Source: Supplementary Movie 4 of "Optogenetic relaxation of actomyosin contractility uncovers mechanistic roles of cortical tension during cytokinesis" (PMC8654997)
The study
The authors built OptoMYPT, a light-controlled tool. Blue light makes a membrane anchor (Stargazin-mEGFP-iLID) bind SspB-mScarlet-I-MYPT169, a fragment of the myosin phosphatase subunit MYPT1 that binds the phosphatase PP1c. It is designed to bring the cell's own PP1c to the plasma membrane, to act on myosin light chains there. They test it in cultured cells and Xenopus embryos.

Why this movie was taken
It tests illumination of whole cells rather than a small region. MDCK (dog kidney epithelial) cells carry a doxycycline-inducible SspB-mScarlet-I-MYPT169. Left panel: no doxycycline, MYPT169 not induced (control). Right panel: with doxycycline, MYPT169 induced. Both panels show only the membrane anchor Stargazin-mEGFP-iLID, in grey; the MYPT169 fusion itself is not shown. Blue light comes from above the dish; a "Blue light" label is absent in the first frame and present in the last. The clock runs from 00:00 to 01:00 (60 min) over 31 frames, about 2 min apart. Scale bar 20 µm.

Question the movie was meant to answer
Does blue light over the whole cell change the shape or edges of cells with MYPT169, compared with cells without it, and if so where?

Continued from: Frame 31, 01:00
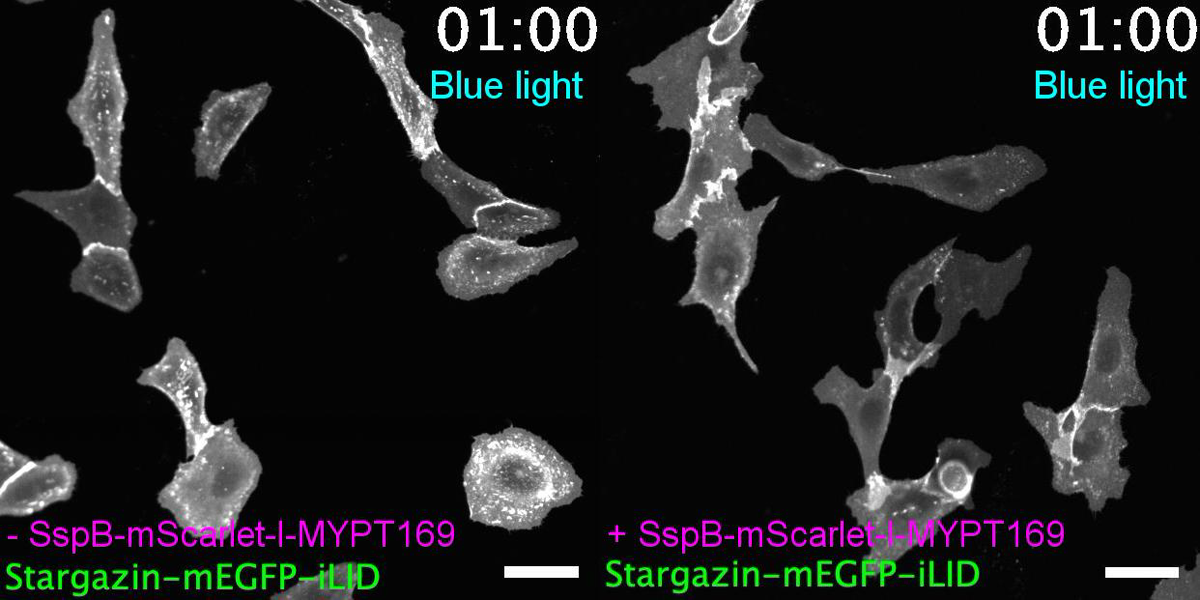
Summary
MDCK cell shape reflects a contest between actin, which pushes edges outward, and phosphorylated myosin II, which pulls the cortex inward against adhesions. Blue light should bring MYPT169 and its PP1c to the membrane, weakening the pull. Light was on by 00:02 without immediate change. By 00:10 the long-armed induced cell roughened along one flank, and by 00:18 it had pointed lamellae on both. Between about 00:14 and 00:34 jagged lamellae advanced from several induced cells: the upright pair fanned out, the bright cell grew a sheet on its right until it touched the strand-linked pair, and that pair extended its outer tips. Net spreading rose until about 00:50, then levelled off.

Induced regions also withdrew. The long-armed cell's left arm thinned to a thread by 00:18 and was a stub by 00:42. The broad cell at the top of the chain pulled in its right margin by 00:26, leaving fibres, and the lowest cell of the gap group lost its upper tip; both later pushed out again. The middle cell of the gap group narrowed below its new lobe. Controls protruded too, and retracted clearly, as in the upright cell (from 00:14), the small isolated cell (00:44–00:58) and the round cell, which notched its lower right margin from about 00:30 and ended about a tenth smaller.

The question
Partly. Illuminated cells with MYPT169 do change at their edges, and lamellae appear mainly along free sides that had been narrow or concave; compare 00:00 with 00:34, 00:50 and 01:00 in the upright pair and the bright cell. Together they cover about 11% more ground after an hour, against about 2% for the visible parts of the controls. The groups overlap: induced groups gained about 7–22%, while control groups ranged from an 11% loss to a gain of up to 17% in the upright cell and its broad neighbour, partly hidden by the label. The difference is in net advance, not in whether cells retract.

The direction fits lowered membrane-associated contractility. In companion movies from the same study, MYPT169 and PP1c reach the membrane by the first frame after light, and a locally lit edge with MYPT169 extends points over the following 10–20 minutes while a lit edge with SspB alone does not. Here, however, few cells, different starting shapes and no unlit or doxycycline-only comparison limit the answer, and the anchor shows neither MYPT169 recruitment nor myosin phosphorylation, so the mechanism remains inferred.

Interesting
The contact between the bright and long-armed induced cells becomes longer, brighter and zigzag by 00:50–01:00, while most control contacts stay smooth. In the upright pair a patch of doubled anchor signal spreads at the contact from 00:56, which looks like one lamella sliding over another and makes overlap a good explanation for the zigzag too; slack junctions remain possible. I am moderately sure of the shape, unsure of the cause. Z-stacks with E-cadherin labelling, plus junction laser cuts, would separate these.

The lowest cell of the gap group has a bright crescent at its edge before the light comes on. It closes into a ring by about 00:18, widens to about 10 µm near 00:34, and remains about 8–9 µm across to 01:00. Such persistence argues against a brief circular ruffle, and the early start argues against a MYPT169 effect; a large vacuole, folded membrane or engulfed material would fit. Z-stacks with dextran uptake and a nuclear stain would test this.

Several induced edges reversed direction. The lowest cell's upper tip withdrew about 8 µm by 00:26 and had recovered by 00:48, and the cell-free gap widened by about a sixth by 00:16, then shrank to about 60% of its largest area. Slow loss of membrane tension could explain contraction first and spreading later; chance cycles of protrusion and retraction could too. My confidence is low. The same measurements in unlit cells and in a phosphatase-binding mutant would test it.

